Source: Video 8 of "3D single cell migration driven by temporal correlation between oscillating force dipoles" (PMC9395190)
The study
The authors place single fibroblasts in a soft, elastic, porous 3D matrix made by other fibroblasts (a cell derived matrix, later cleared of its cells by lysis). They film the cells and the surrounding matrix together, to ask how cell behaviour relates to matrix deformation.

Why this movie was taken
It follows one cell and its surrounding matrix over time, so that cell position and matrix displacement can be measured in the same recording. The cell is most likely an NIH3T3 mouse fibroblast, the main line of the study; the caption does not name it. No drug treatment is mentioned. Three panels show the same field: left, LifeAct (red, labels actin filaments) in the cell; centre, fluorescent fibronectin (yellow), marking the matrix network; right, the merge. The clock is in hh:mm:ss and runs from 00:00:00 to 01:31:20. Scale bar 25 µm. The exact frame interval and microscope for this movie are not stated.

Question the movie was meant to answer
What do the cell's position and shape do over time, and what, if anything, happens to the fibronectin network around it?

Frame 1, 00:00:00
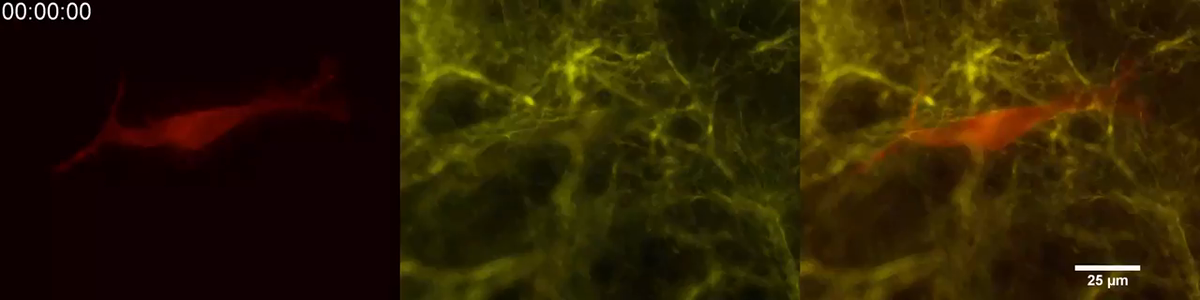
The fibroblast sits in a soft fibronectin network that other fibroblasts built and that has since been cleared of their cells, so any active pulling here should come from this one cell. In fibroblasts generally, actin polymerisation extends protrusions, integrins clamp their tips to fibronectin and connect it to actin, and myosin II pulls on those filaments. Because the matrix is elastic, that pull can either drag fibres toward the cell or haul the cell body forward, and releasing an adhesion lets the fibres spring back. Filming cell and network together asks how these two outcomes are linked in time.

At the start the cell is stretched into a spindle roughly 110 µm long, anchored or probing at both ends: each end splits into two thin LifeAct-positive arms, and neither yet looks like a clear front. LifeAct is brightest in the body, probably in part because the cell is thickest there. Fibronectin forms an irregular mesh with open pores, and some fibres run along the cell's flank and near its forked ends, where they could serve as handholds. The cell is probably already under tension between its two ends, but a single frame cannot show whether the fibres are strained or which way it will move.

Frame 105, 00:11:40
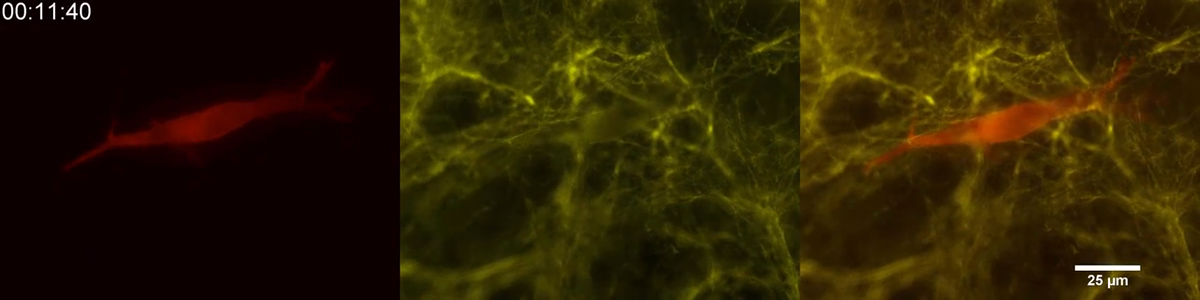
The fibroblast goes through a pull-and-relax cycle that draws in matrix from both of its ends. Between about 1:20 and 4:00, the left fork moves about 7 µm toward the cell body and the fibronectin crossing beneath it about 5 µm, while the knots beside the right fork and under the body move about 2 µm the opposite way. The strand under the body also shifts 2–3 µm toward the left fork, and the body becomes brighter in LifeAct. This convergence argues for local traction rather than drift: myosin II is probably pulling on actin coupled through integrins to these fibres. By about 8:30 fork and fibres have returned to, or slightly past, their starting places, fitting elastic recoil as contraction eases; the left tip follows more slowly, still re-extending until about 11:00. Because the fork returns with the fibres, the cell seems still attached there.

The upper left arm then shrinks to a stub and leaves the bright fibronectin knot, which moves only 1–3 µm during the cycle. The upper right arm extends about 7 µm and withdraws again. The thickest part of the body, probably around the nucleus, ends only a few micrometres nearer the right end: internal rearrangement, not yet clear migration.

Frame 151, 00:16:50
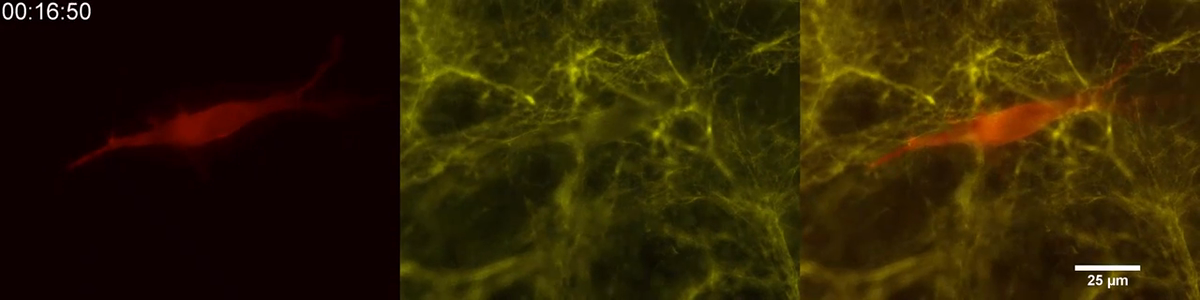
The fibroblast is now in a mainly protrusive phase, exploring ahead of its right end without noticeably pulling the matrix. The upper right arm lengthens again by roughly 10 µm over five minutes and thins toward its tip, returning to the height it reached during the earlier pull. The lower right process also gains a faint, thin extension of about 4–5 µm. Actin polymerisation probably drives both; any adhesions at the tips cannot be resolved here.

A small LifeAct-positive spike also rises from the body's upper flank toward the overlying fibronectin cluster, then looks shorter, while short projections appear along the flank to its left and one below the body. These look like side probes, perhaps testing nearby fibres for grip. The left stub shrinks further and the left tip draws in by about 2 µm.

The fibres above and below the body and around the right fork stay within about half a micrometre, and the thick body does not advance. Any contraction is therefore either weak or balanced by resistance at both ends, and the two growing right arms make that side a candidate front, not yet an established one.

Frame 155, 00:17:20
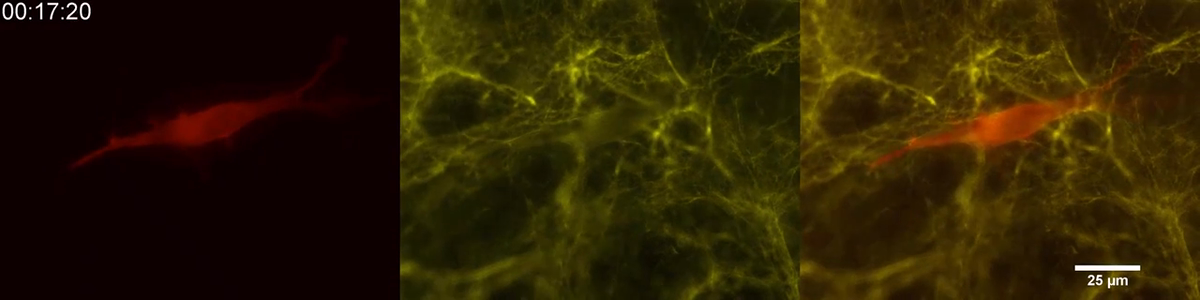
The fibroblast keeps probing from its right end without a measurable pull on the matrix. Over these 30 seconds the thick body, the left tip and the fork hold their positions to within a micrometre or two. The long upper right arm stays extended, with its faint tip displaced outward by at most about 2 µm, too little to call a new advance. The fibronectin knots around the right fork, the cluster above the body and the strand below it also stay in place.

This interval is short compared with the roughly four-minute pull seen earlier, so a slow build-up of contraction could go unnoticed. The still fibres are consistent with steady tension, resisted by the matrix at both ends, or with little tension at all; position alone cannot separate these. The arm's persistence suggests its actin core is stable for now, perhaps with some adhesive support, but its grip remains untested until fibres near it move.

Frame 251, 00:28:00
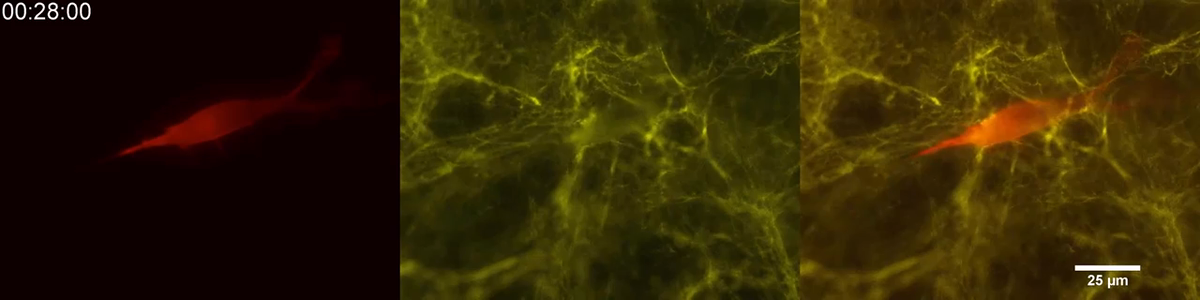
The fibroblast contracts slowly and then lets go of its left extension, which now behaves as a rear. From about 23:00, fibronectin strands along that extension move inward by 4–5 µm, and the knots beside the right fork and under the body move 2–3 µm the opposite way, while the cluster above stays put. This convergence fits a slow build-up of myosin tension transmitted through integrins at both ends.

The left tip creeps only about 5 µm toward the body until 26:10, then retracts by roughly 10 µm more, leaving a short, LifeAct-bright cone and a faint trace behind. Because the quick retraction comes after the matrix has been drawn in, rising tension may have overcome the left end's adhesions. The strands have not sprung outward by 28:00, so how much load the tail carried is unknown, and gradual disassembly of adhesions could also explain the release.

On the right, the upper arm holds and its end widens, perhaps spreading on fibres there. The faint lower process lengthens as far as the field edge by about 21:20, and a broad, dim LifeAct-positive patch appears between the arms by 28:00. The flank spikes fade. The body advances only 2–3 µm: polarity now favours the right, but the cell has mostly shortened.

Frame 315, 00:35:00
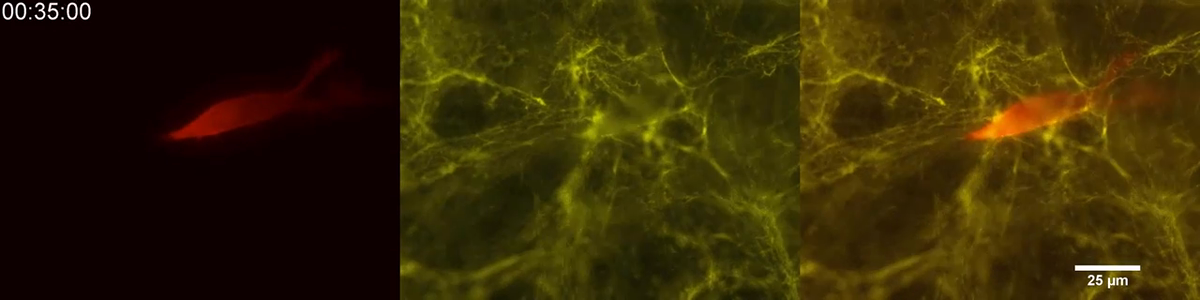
The fibroblast finishes drawing in its rear and brings its body forward. The tail retracts about 18–20 µm, more than half of it in the first 40 seconds and most of the rest by 32:40, after which the rear tip almost stops. The tail first shortens into a blunt, LifeAct-bright nub, then merges into a tapered body. This decelerating course fits a released tail shortening under stored tension, probably aided by myosin, and then being checked by remaining attachments.

The matrix answers in two steps. From 28:00 to about 30:30 the knots beside the right fork and under the body move about 1 µm outward, a slight and brief elastic relaxation that follows the tail's release. From about 31:00 they return, while the strands and the knot behind the rear move about 2 µm forward; the strand beneath the rear of the body has shifted 2–3 µm forward overall. The cell therefore contracts again and probably still grips fibres at its rear.

The thick body shifts about 8–9 µm toward the right, while the upper right arm persists without extension and the dim LifeAct-positive patch beside it stays spread. Those right-side processes may provide the anchorage; translocation now accompanies shortening.

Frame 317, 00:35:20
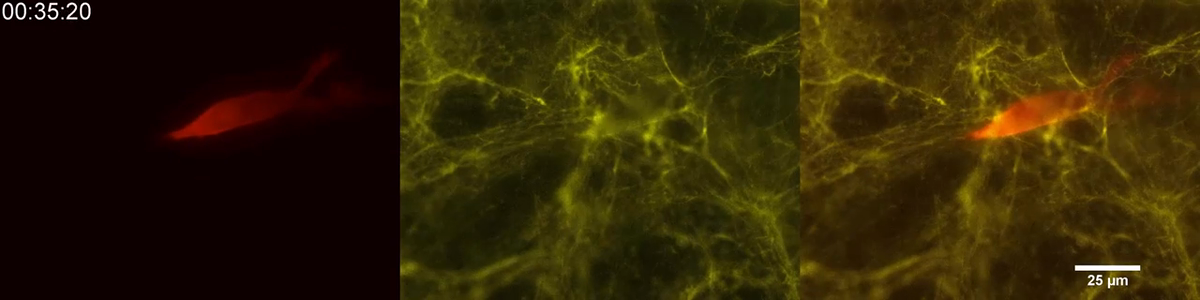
The fibroblast pauses after pulling in its rear, with no resolvable migration or matrix displacement over these 20 seconds. The LifeAct-bright rear tip, the thick body and the upper right arm keep their positions. The arm's base looks very slightly altered, but by too little to count as extension or retraction.

The fibronectin strand beneath the rear and the knots behind it and beside the right fork also stay in place, so the fibres carried forward earlier have not sprung back. This fits a rear that is still attached and under a roughly balanced load, with myosin tension probably resisted by the matrix at both ends. Slow relaxation, or fibres that have been permanently rearranged, could look the same over so short a time. The stillness supports the earlier view that the rear's fast shortening has been checked, but it does not show whether the remaining attachments will hold or release.

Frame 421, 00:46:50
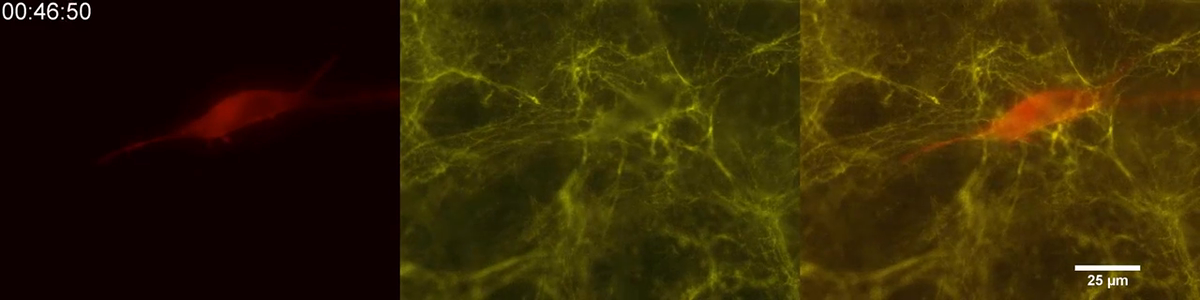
The fibroblast switches from shortening to re-extension on the side it had just withdrawn, and the matrix relaxes first. From about 36:00 to 40:00, fibronectin beside the right fork and the knot under the body move about 3 µm away from the left end, strands behind the old rear move 3–4 µm the opposite way, and the dense fibronectin at the rear loosens into fainter strands. The cluster above stays put. LifeAct also dims in the rear nub. This divergence fits easing myosin tension with elastic recoil at both ends, and the fibres then stay largely relaxed.

The left tip stays put until about 37:30, after the recoil has begun, then advances as a thin process and gains roughly 20 µm by 45:00 before slowing. It outruns the fibres, so actin polymerisation probably drives most of this growth, perhaps guided by the fibres running alongside. That end is therefore not a fixed rear.

Small projections appear beneath the body, the upper right arm thins, and the lower right process brightens and thickens out to the field edge. The thick body drifts 2–3 µm right during the recoil and then settles back, so the cell spreads in both directions without further net migration.

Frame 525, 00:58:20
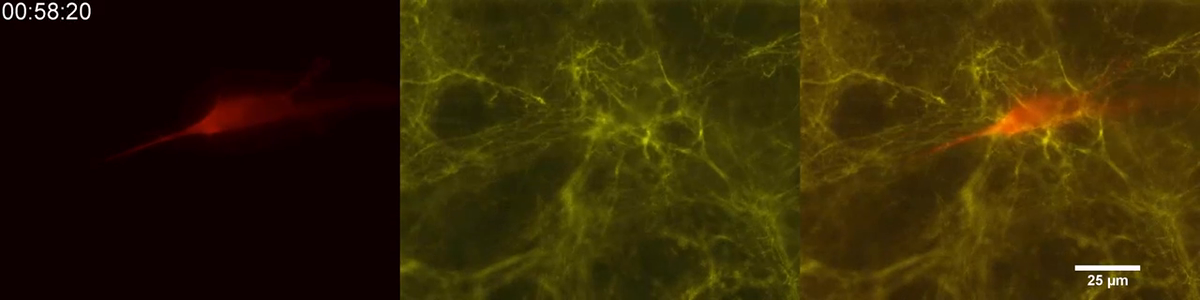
The fibroblast enters a new contraction phase, pulling in fibronectin from both sides toward its body. In two steps, at about 47:00–50:00 and 54:00–57:00, the knots under the body and beside the right fork and the fibre above it drift left by about 4 µm, while the strands under the left process move about 4 µm the opposite way. The cluster above and left of the body stays put. This convergence argues against drift and fits myosin tension transmitted through integrins at both ends, loading fibres that had relaxed earlier. Fibronectin also becomes dense around the left base of the body, where fibres from both sides are being gathered.

The LifeAct-brightest part of the body shifts about 2 µm left toward that base, but the body as a whole ends close to where it began. The left process first gains slightly, then its tip draws back a few micrometres. Its base tapers and becomes LifeAct-brighter, perhaps as actin is packed together under load, though focus also changes.

The upper right arm shortens by about 54:20, then becomes traceable farther out again. Matching pulls at both ends do not yet favour either as the front: this is matrix contraction rather than migration.

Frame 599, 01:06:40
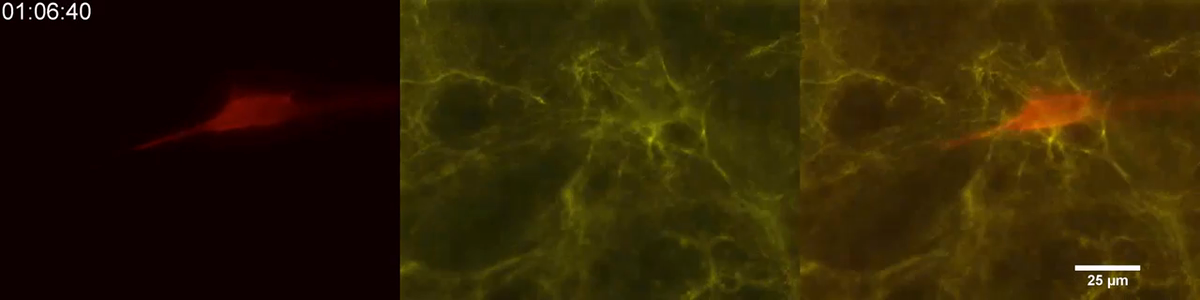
The fibroblast relaxes and then contracts again, with cell and matrix changing together. From about 59:40 to 01:03:40, fibronectin strands under the left process move about 5 µm outward, while the knot beside the right fork and the fibre above it move about 2.5 µm the opposite way. The body spreads and LifeAct dims in it. Outward motion on both sides argues against drift and fits easing myosin tension with elastic recoil.

From about 01:04:00 the fibres reverse: by 01:06:40 the left strands have come back inward by 4–5 µm and the right-hand fibres by about 1.5 µm, as the body compacts and brightens. This is probably renewed contraction through surviving integrin contacts. The left tip holds until about 01:04:40, then retracts about 10 µm, so it gives way after the pull has begun and outruns the nearby strands.

The upper right arm shrinks steadily to a blunt corner without clearly dragging fibres, so it probably bore little load. The lower right process still reaches the field edge, and the body ends several micrometres farther right although the fibres beside it have not gone that way: a modest step of migration.

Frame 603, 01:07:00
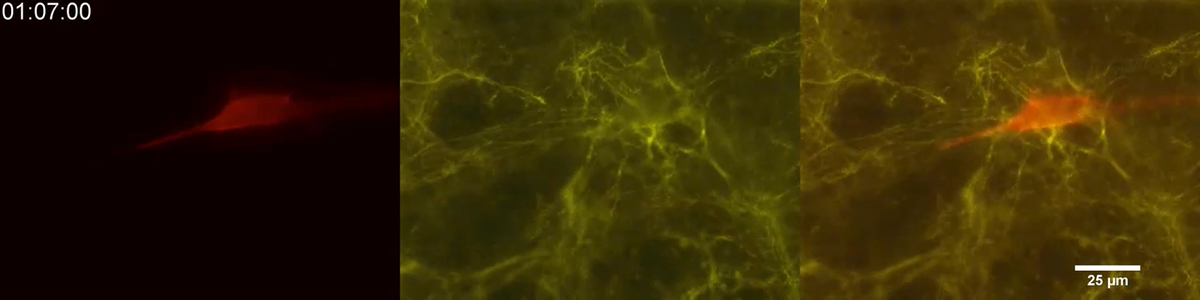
The fibroblast holds its contracted state over these 20 seconds, with no resolvable migration or new pull on the matrix. The compact body, its blunt upper right corner and the faint right process keep their positions, and the left tip differs by only about 1–2 µm, too little to call further retraction. The fibronectin knot beneath the body, the knot beside the right fork and the cluster above also stay in place, so the fibres have not recoiled again.

Sharper focus, not new matrix assembly, now reveals fine fibronectin strands running nearly straight beside the left process and converging on its base. They could carry the cell's pull into the matrix on that side, although alignment alone does not show whether the cell tightened them or simply extended along existing fibres. Myosin tension is probably balanced for now by matrix resistance; a slow pull like the earlier ones would be hard to detect in so short a time.

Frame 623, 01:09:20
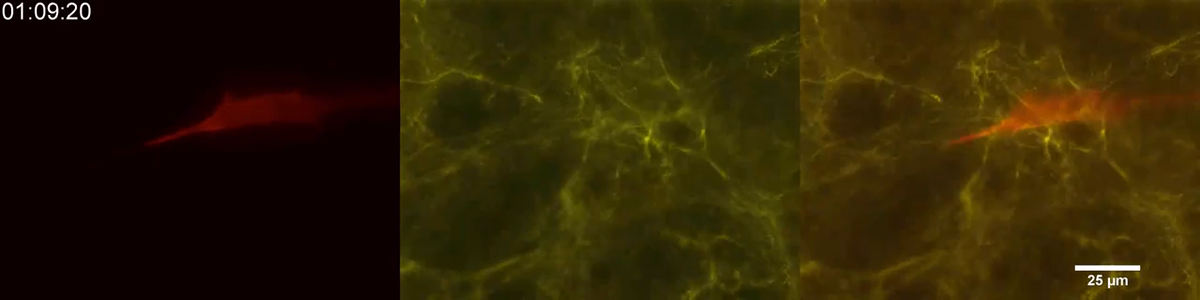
The fibroblast spreads its compact body toward the right, and the matrix begins to relax as it does so. The blunt right corner loses its sharp edge by about 01:07:40. LifeAct then fills roughly 10 µm beyond it while dimming in the body, and because its total hardly changes as the cell's area grows, existing cytoplasm and actin are probably spreading thinner. Actin polymerisation, relaxed cortical myosin or both could drive this. The change is already clear while the fibronectin is still sharp, so the softer focus at the end does not explain all of it.

The left tip draws in about 3 µm, all by 01:07:40, then holds. The fibres are most tightly gathered at about that time. After about 01:08:00 the strands under the left process and below the body start back outward by 1–2 µm, while the knot beside the right fork has barely moved. The relaxation therefore shows first on the left and is still small, so the change in body shape precedes most of the recoil. The right side regains some claim as front, but spreading is not yet migration.

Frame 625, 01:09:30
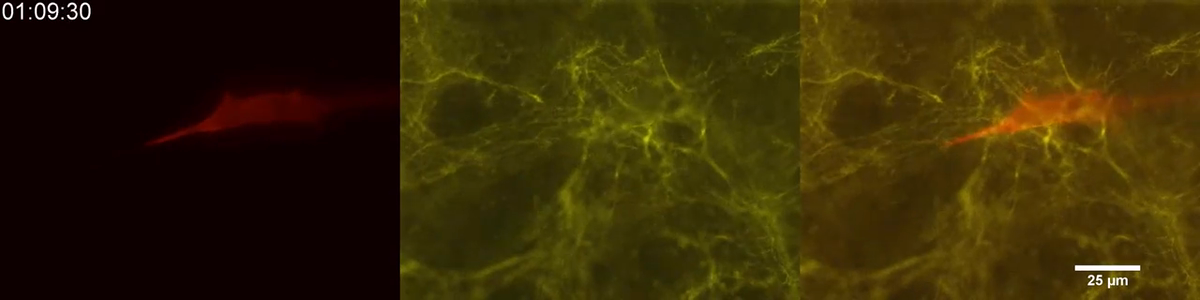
The fibroblast keeps its newly spread shape over these 10 seconds, with no resolvable migration, protrusion or further matrix movement. The left tip, the body and the dim LifeAct-positive region on its right all stay in place. The fibronectin knot beneath the body, the one beside the right fork and the cluster above also hold position, to within about a third of a micrometre.

The fibronectin comes back into focus, so the fine strands converging beside the left process reappear rather than newly assemble. Because the right side stays broad and dim in this sharper view, the spreading described earlier is more likely a real change of cell shape than blur.

Compared with their last sharp view at 01:07:00, the strands on the left and the one below the body now sit 1–2 µm farther out, which confirms that the left side has begun to recoil and that tension there is probably falling. Ten seconds is too short to show whether this relaxation is continuing.

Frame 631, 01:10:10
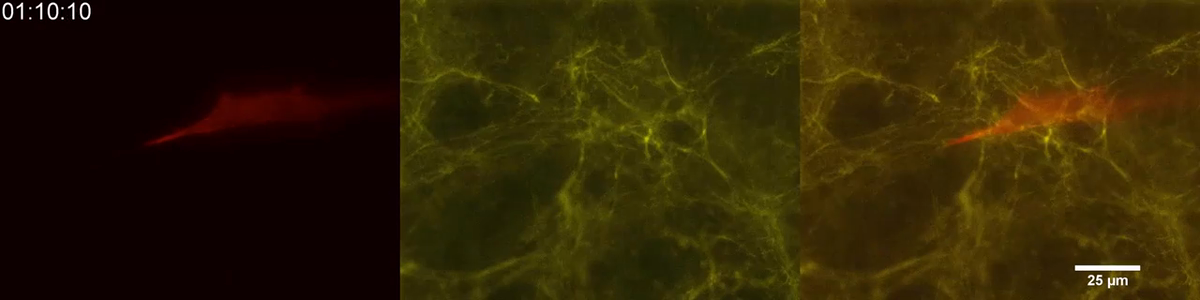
The fibroblast stays spread while the matrix around it goes on relaxing. Over these 40 seconds the strands under the left process and the strand below the body move about 1 µm outward, and the knot beside the right fork and the fibre above it move about half a micrometre the opposite way. Each shift is small, but the sides diverge and the movement continues that of the previous minute, so it fits falling myosin tension and elastic recoil rather than drift. The knot beneath the body, lying between them, stays put.

The left tip advances by about 1 µm along with its fibres, consistent with an end that is still attached and carried outward by the recoil. The left process keeps its LifeAct-bright core, perhaps bundled actin, while the body becomes dimmer as the cell spreads. The body and the faint process running right keep their positions, so this is relaxation without migration.

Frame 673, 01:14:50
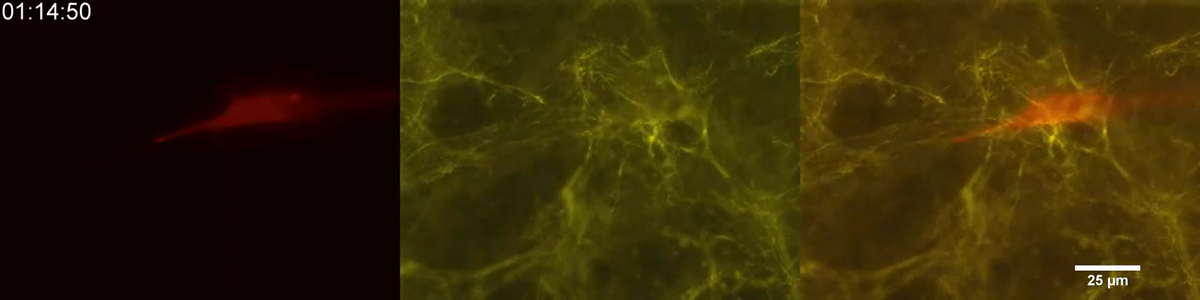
The fibroblast completes its relaxation and then contracts again, reversing much of its recent spreading. Until about 01:12:00 the strands under the left process move a further 2 µm outward and the knots under the body and beside the right fork a little over 1 µm the opposite way, fitting elastic recoil. The left process lengthens by about 4 µm meanwhile, twice as far as its fibres, so it probably also protrudes.

From about 01:12:20 the movement reverses. The left strands and the strand below the body come inward by about 3.5 µm, and the knot beside the right fork and the fibre above it move about 1 µm the opposite way. The cluster above and left is drawn in too, by about 2 µm, so the pull now reaches farther into the network. This graded convergence fits traction by myosin through integrins rather than drift.

Meanwhile the body narrows, LifeAct brightens there and a right corner with a bright point reappears, probably as actin-rich cytoplasm is gathered in. The left tip retracts about 6–8 µm, roughly twice as far as the nearby strands, so it may be slipping or partly releasing. This is mainly contraction, with little net migration.

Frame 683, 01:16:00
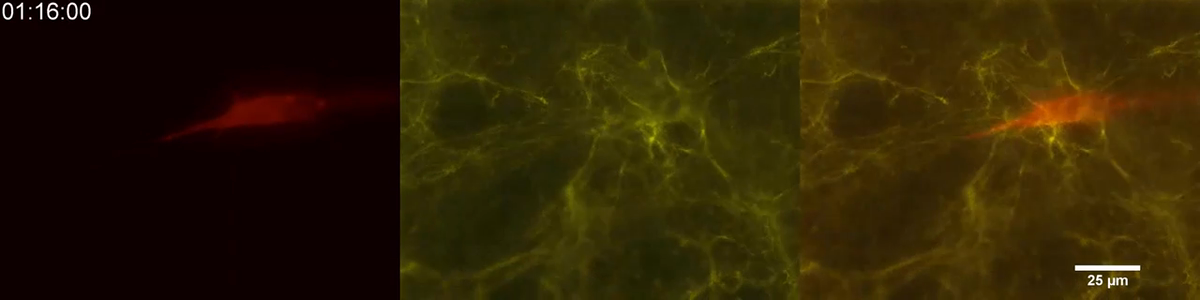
The fibroblast keeps contracting: the pull begun in the last interval continues on the left while the body spreads to the right again. The strands under the left process and below the body move a further 1–2 µm inward, the cluster above about 1 µm the same way, and the knot beside the right fork just under 1 µm in the opposite direction. This fits myosin traction still drawing the network together. The left tip retracts about 2–3 µm, nearly all by 01:15:20, and then holds. Its shift is close to that of the nearby strands, so this contact may be carrying load and moving with its fibres.

LifeAct next fills roughly 8 µm beyond the body's former right margin, clearest by 01:15:40, and a small LifeAct-bright point appears at the new margin by 01:16:00. It may be a local actin-rich protrusion or contact. Actin polymerisation probably drives the spreading, perhaps helped by cytoplasm pushed forward as the left side shortens.

Pulling at the rear and spreading at the right therefore overlap. The right side regains some claim as front, but an earlier spread there reversed, so this is not yet migration.

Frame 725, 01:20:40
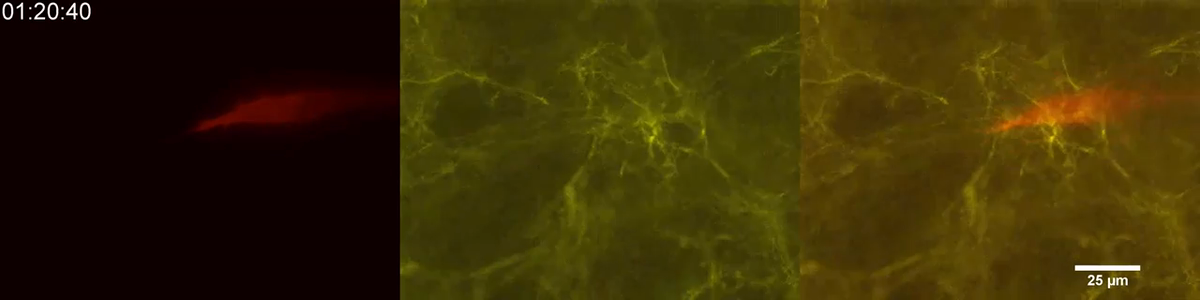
The fibroblast holds its strongest contraction of the recording so far and then withdraws its left process again. Fibres on the two sides draw slightly closer until about 01:18:00–01:19:30, when they are more tightly gathered than in either earlier late pull. The left tip stays within about 2 µm until 01:18:10 while its LifeAct dims. The bright part of the process then shortens by roughly 9 µm, mostly by 01:19:50, leaving a short, LifeAct-bright cone and a faint trace, perhaps a retraction fibre, still reaching near the old tip. As in the earlier retraction, the process gives way when the matrix is already pulled in, fitting adhesions that weaken or fail under myosin tension.

From about 01:20:00 the fibres begin to spread: by 01:20:40 the left strands have moved about 1 µm outward and the knot beside the right fork just under 1 µm the opposite way. The recoil starts within about two minutes of the release, so the process may have carried load, although easing contraction would look the same.

The body's left shoulder slopes back and its mass shifts about 3 µm right, with a fine spike on the lower flank carried along. The small point at the right margin does not persist. Rightward translocation now looks more plausible.

